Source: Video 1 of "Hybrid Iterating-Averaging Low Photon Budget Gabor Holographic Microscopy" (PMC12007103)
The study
The authors work on label-free quantitative phase imaging of live samples with in-line holography, and compare three ways of computing a phase image from several holograms (GS, GA and IGA) under bright and very dim recording conditions.

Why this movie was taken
It is the bright-condition recording (4 ms camera exposure) of live human spermatozoa, reconstructed with the Gerchberg-Saxton (GS) algorithm. There is no stain or fluorescent marker; grey level reports optical phase delay. A microscope with a 20x/0.46 NA objective and red, green and blue laser light recorded three holograms at once on a colour camera, and each frame is computed from these three. Single panel, 300 frames at 90 fps, about 3.3 s in total; the printed clock ends at "03:32 s", which is read here as 3.32 s. Scale bar 20 µm. In-line holography can leave diffraction patterns ("twin image") overlaying objects. Sperm tails are about 0.4-0.5 µm wide; the resolution limit is 0.8 µm.

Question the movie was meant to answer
What can be seen of the sperm cells, their tails and their movement, and what does the image background look like over time?

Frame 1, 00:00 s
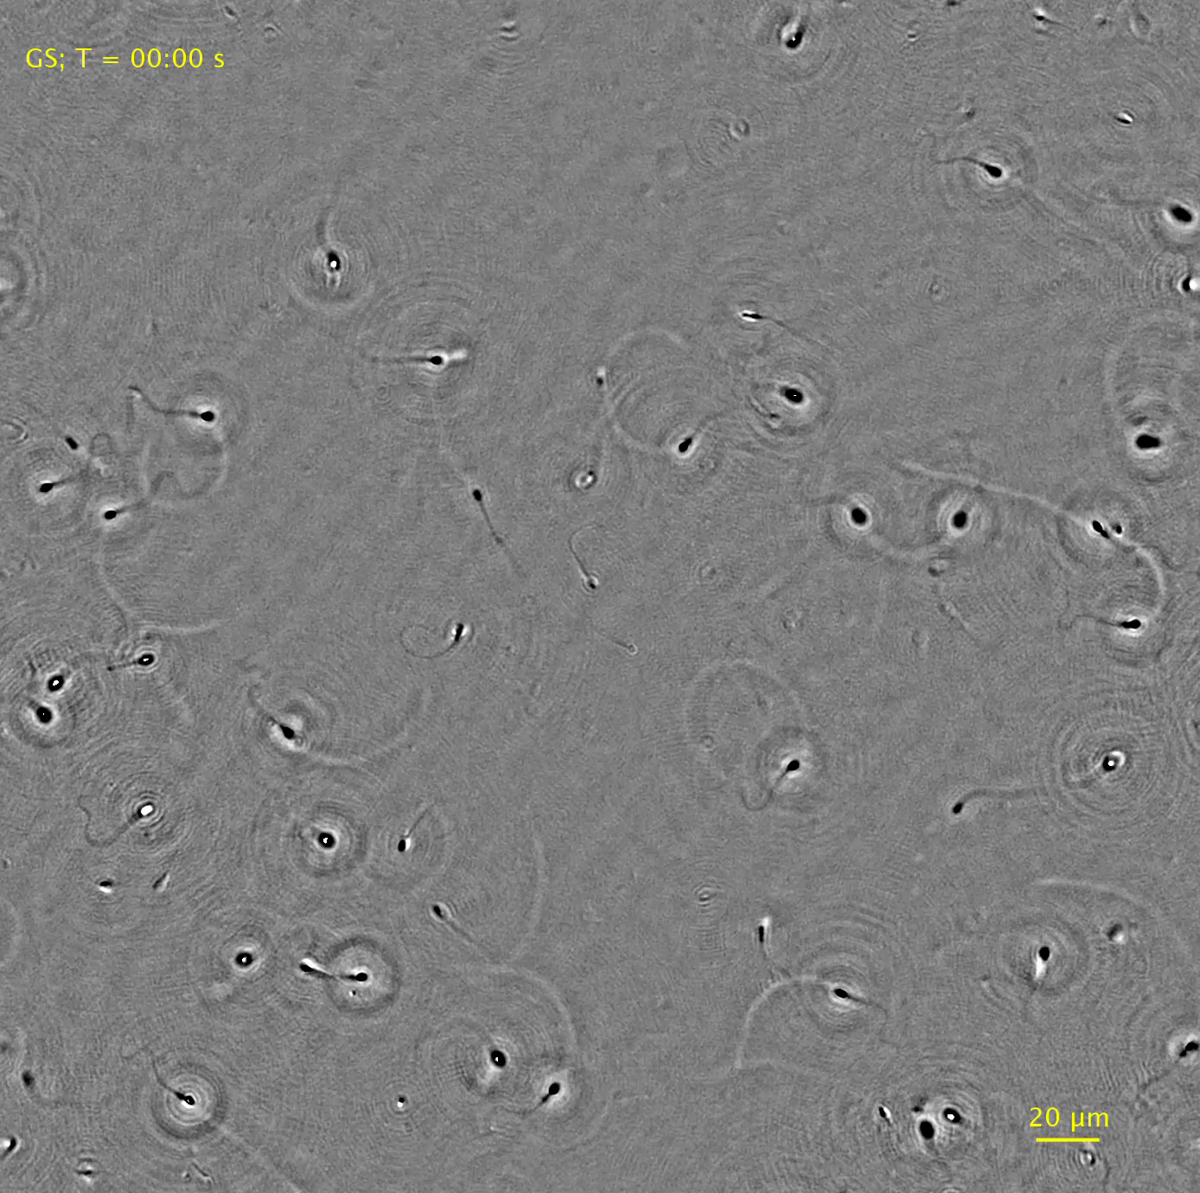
These are live human spermatozoa, each a compact head carrying condensed paternal DNA, a mitochondria-wrapped midpiece and a flagellum typically about 50 µm long overall. In a beating flagellum, dynein motors slide axonemal microtubules against one another, using ATP, and the resulting bending waves push the cell forward head first. With no label, contrast comes from optical phase delay, so the dense, protamine-packed heads stand out strongly while the flagella, thinner than the resolution limit, are faint. The recording tests whether those tails and the swimming they drive can be followed at 90 fps.

Dozens of cells are scattered at low density with heads pointing in many directions, so there is no sign of a shared heading. Several show only the proximal flagellum, straight in some and arced or hooked in others; the bends fit active beating, but one frame cannot prove it or separate motile from immotile cells. Ringed heads, some with bright cores, probably lie at other depths or orientations, with twin-image fringes added. The broad pale arcs are too wide for flagella. At one right-hand cell the arc begins at the head, opposite the tail, so it is probably a ghost of the upcoming swimming path left by time-averaged background subtraction; later frames can test this.

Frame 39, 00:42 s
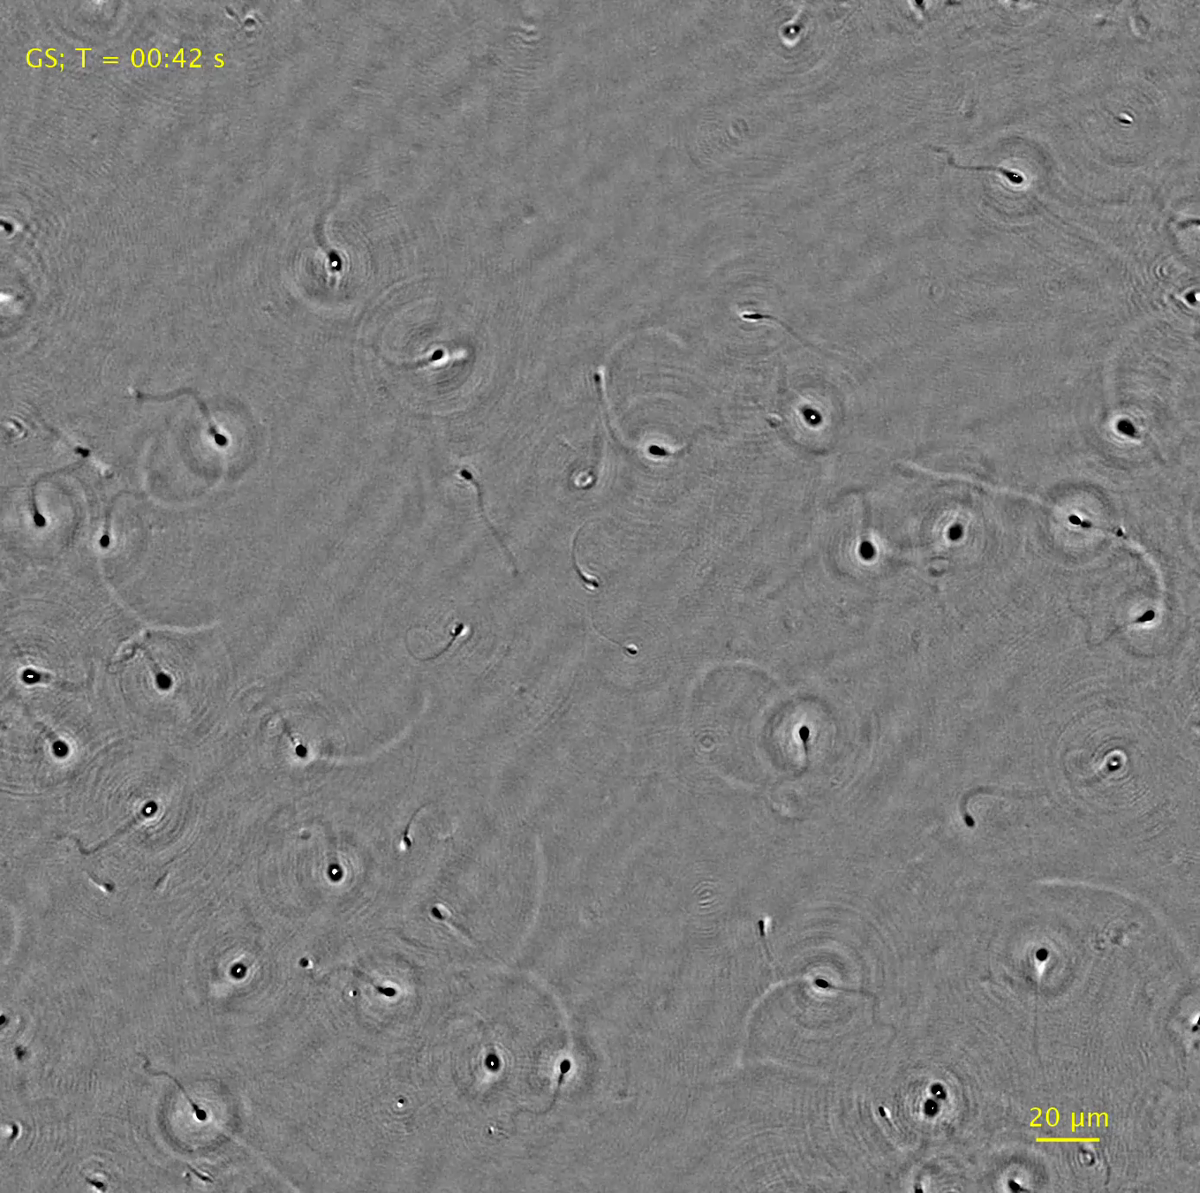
Many of these sperm are actively swimming, so their axonemal dyneins must be cycling on ATP. In 0.42 s, numerous heads advance about 6-12 µm, roughly 15-29 µm/s, in different directions while others hold position, which rules out bulk flow or stage drift. The swimmers' flagella change shape, as travelling bends would produce, but these two time points cannot give a beat frequency.

Motility is uneven. The lower-left cell with a long hooked tail straightens it with almost no head displacement, so it beats without progressing, perhaps tethered. Near the right side, another swings its head as its tail bends from nearly straight to arced. A few looped or straight cells barely move.

Several swimmers advance onto the stationary pale arcs ahead of them, supporting the background-subtraction ghost reading; the arcs therefore probably preview curved paths. Some heads switch between bright-cored and dark, so rolling or depth change probably contributes. Diagonal background bands come and go without displacing cells, so they are not fluid motion.

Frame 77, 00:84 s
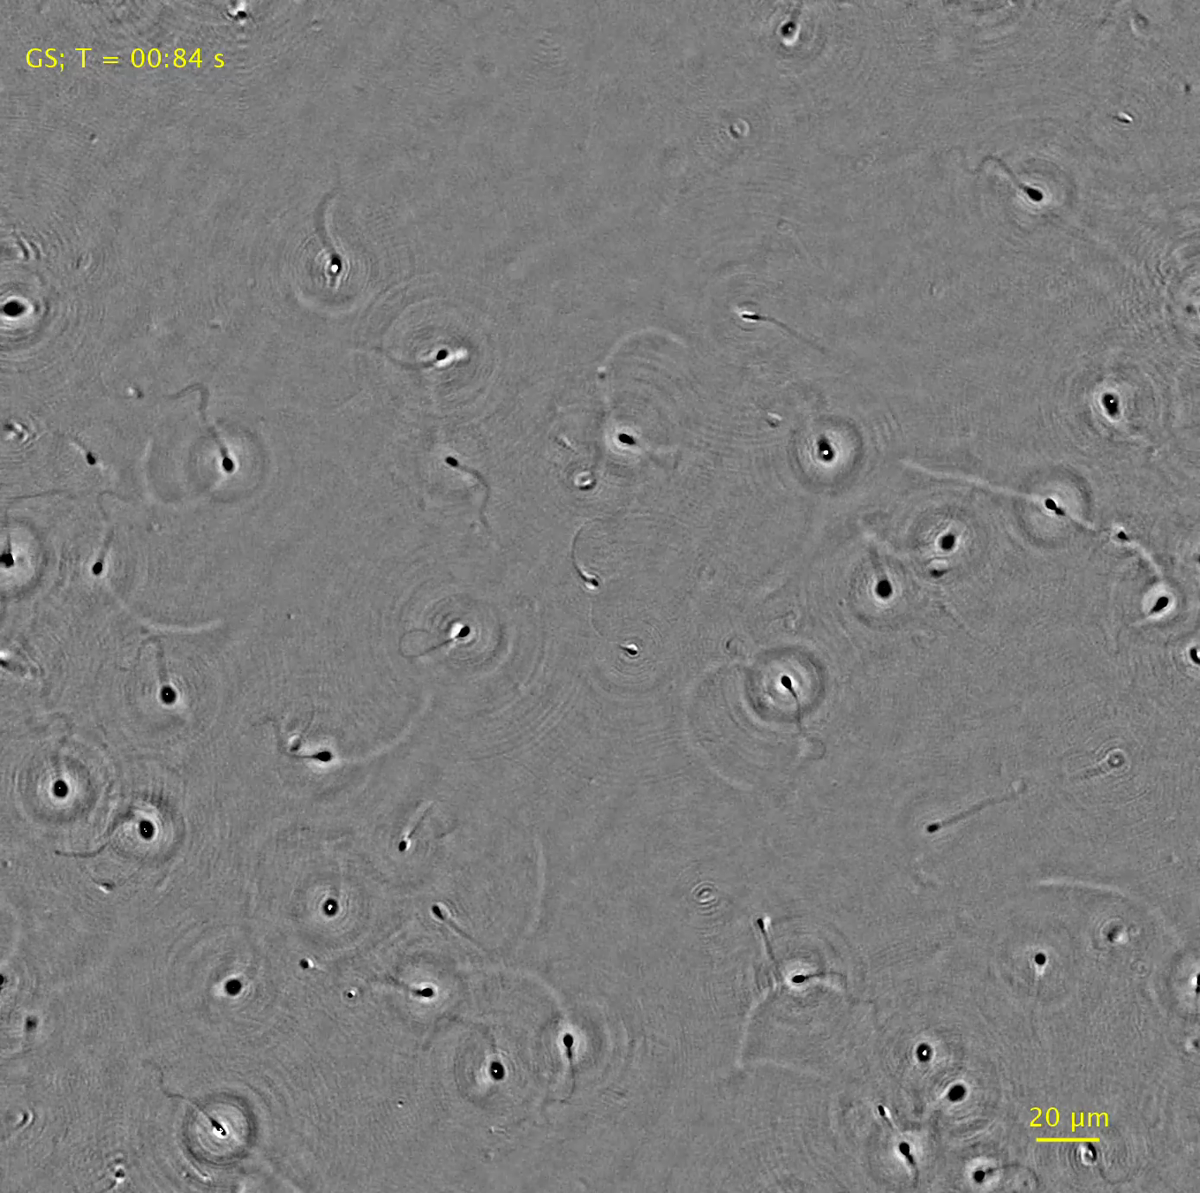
The swimmers keep up their self-propulsion, so dynein-driven beating is still turning ATP into thrust, with wide differences between cells. The fastest clear example, right of centre, advances about 17 µm in 0.42 s (about 40 µm/s), faster than the earlier estimates. Several others cover 7-13 µm. The fast cell's head-tail axis turns steadily toward the pale arc ahead, so its path is curved. An asymmetric flagellar beat, perhaps near a surface, is the probable cause.

Other cells spend their beat without progress. One upper-left sperm switches its tail between straight and curved with its head fixed, probably because it is attached, while looped cells nearby show little change. At the lower right, a hooked cell straightens, bends again and restraightens while its head moves about 11 µm forward. Two neighbouring heads there separate from about 6 to 17 µm, so they were close but not stuck together.

Swimmers continue onto the fixed arcs, strengthening the ghost interpretation. Background bands appear and vanish within about 0.1 s, independently of the cells.

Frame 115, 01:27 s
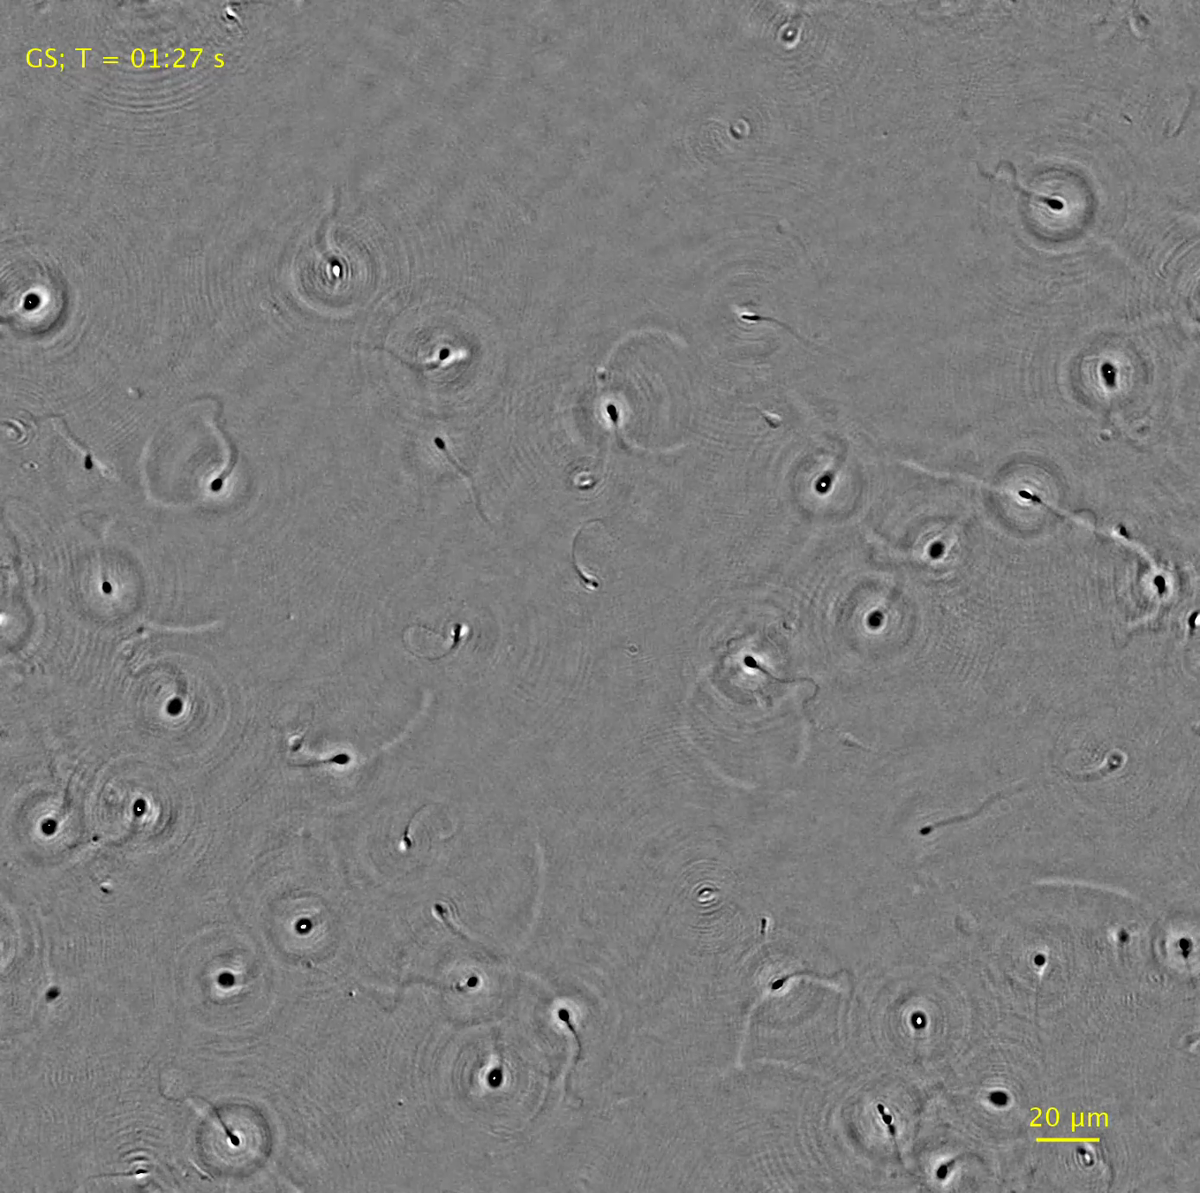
Some of these sperm are turning their beat into circling rather than straight travel. The fast cell right of centre advances another 13 µm or so (about 30 µm/s, slower than before) as its heading swings from upward to up-left, with its flagellum bent behind. A central sperm covers about 10 µm while curving the opposite way, so a rotating current cannot explain both. Their arcs suggest loops about 40 µm across. A consistently asymmetric waveform is the likely cause; opposite turning could reflect different surfaces or roll states, which this movie cannot tell apart.

Other cells advance more directly: one right-hand swimmer progresses about 9 µm along its pale track, and a lower-right cell about 13 µm. Several upper-left and looped cells stay nearly fixed, though one loop's head pivots, so its flagellum is probably still active.

Pale arcs also lie behind cells on track already vacated, so my earlier "upcoming path" wording was too narrow: the ghosts probably record the whole averaged path.

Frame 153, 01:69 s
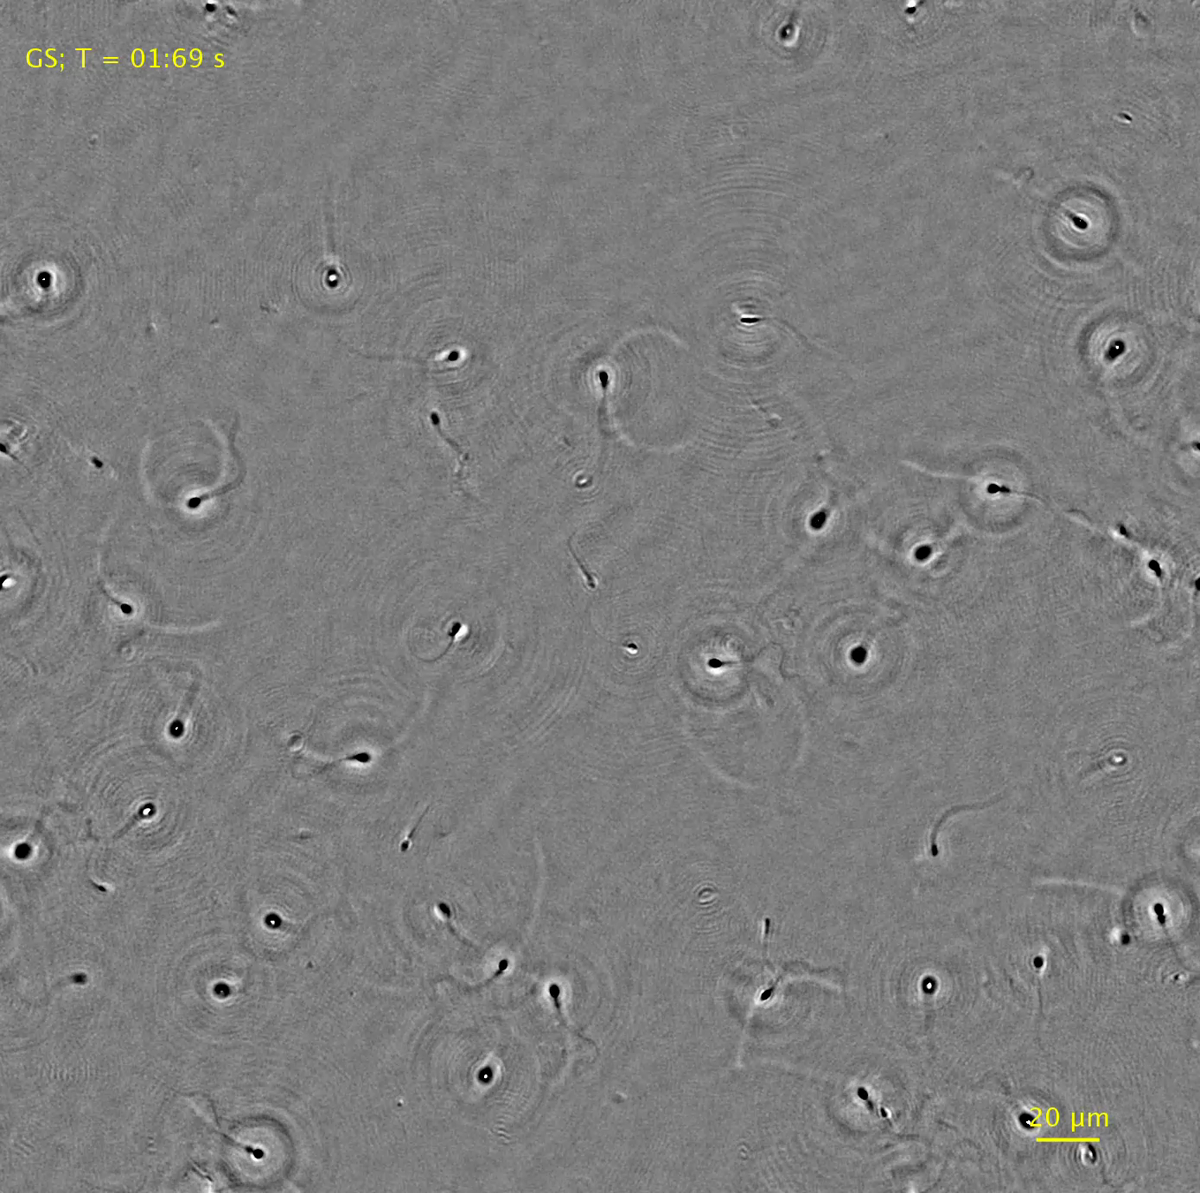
The circling sperm keep turning in the same sense, so each cell's asymmetric beat seems persistent. The fast cell right of centre advances about 11 µm (about 27 µm/s) as its heading swings from up-left to nearly left, counterclockwise. The central sperm covers a similar distance and now heads up its clockwise arc. A left-side cell also turns clockwise, moving about 9 µm. All three stay on their pale arcs.

Other swimmers show similar power on straighter courses: two cells right of centre move about 12 µm downward, and one at the lower right about 14 µm.

Several motile heads alternate repeatedly between bright-cored and dark. That favours rolling or tilting with the beat over a steady depth change, though focus wobble remains possible.

Beating still does not guarantee progress. Two looped cells straighten their tails with heads nearly fixed, so at least those flagella are active, and the cells are probably tethered. One upper-central sperm keeps the same gently curved tail and position; it may be immotile.

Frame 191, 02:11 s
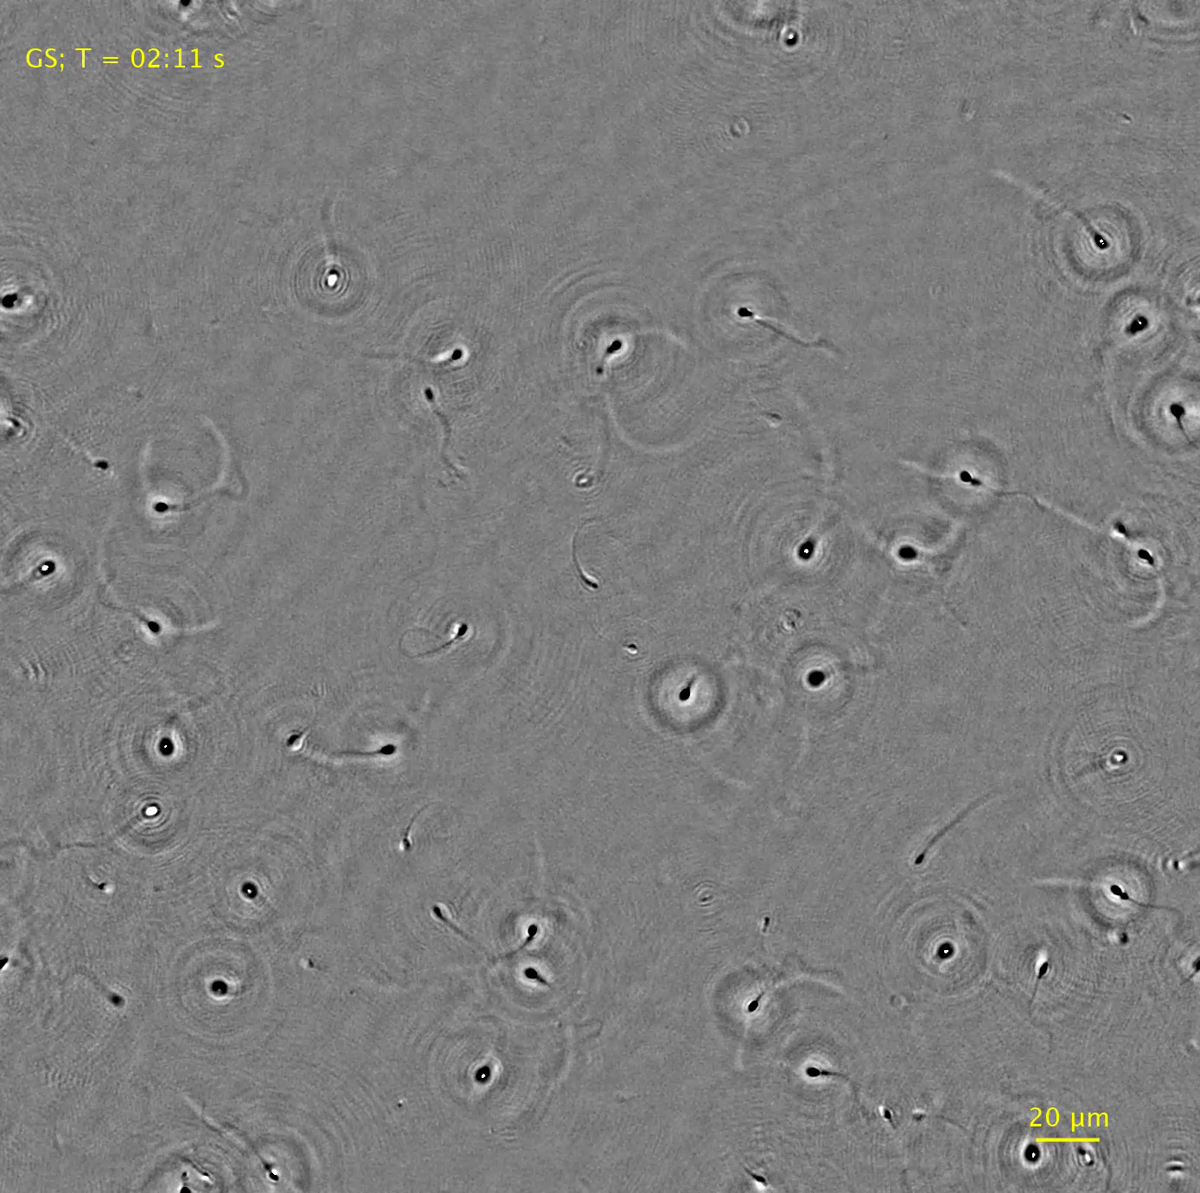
The circling sperm hold their turning sense for another 0.42 s, so the asymmetry of each beat looks like a lasting property of that cell. The fast cell right of centre advances about 14 µm (33 µm/s) and swings from leftward to down-left, still counterclockwise. The central and left-side cells each add about 11 µm clockwise.

At the lower right, the hooked flagellum's bend seems to shift toward its tip until the tail is nearly straight, while the head advances about 6 µm. This fits a dynein-driven travelling bend, though its speed stays uncertain. Two lower-central swimmers approach to about 14 µm and carry on without obvious deflection.

One upper-central head switches from a thin bar to a dark compact profile at about 1.97 s and stays that way, with its tail now clearer and wavier. Human sperm heads are flattened, so it probably rolled or tilted; a depth change is possible. If this is the cell I suggested was immotile, that label is now doubtful. Other upper-left heads remain fixed.

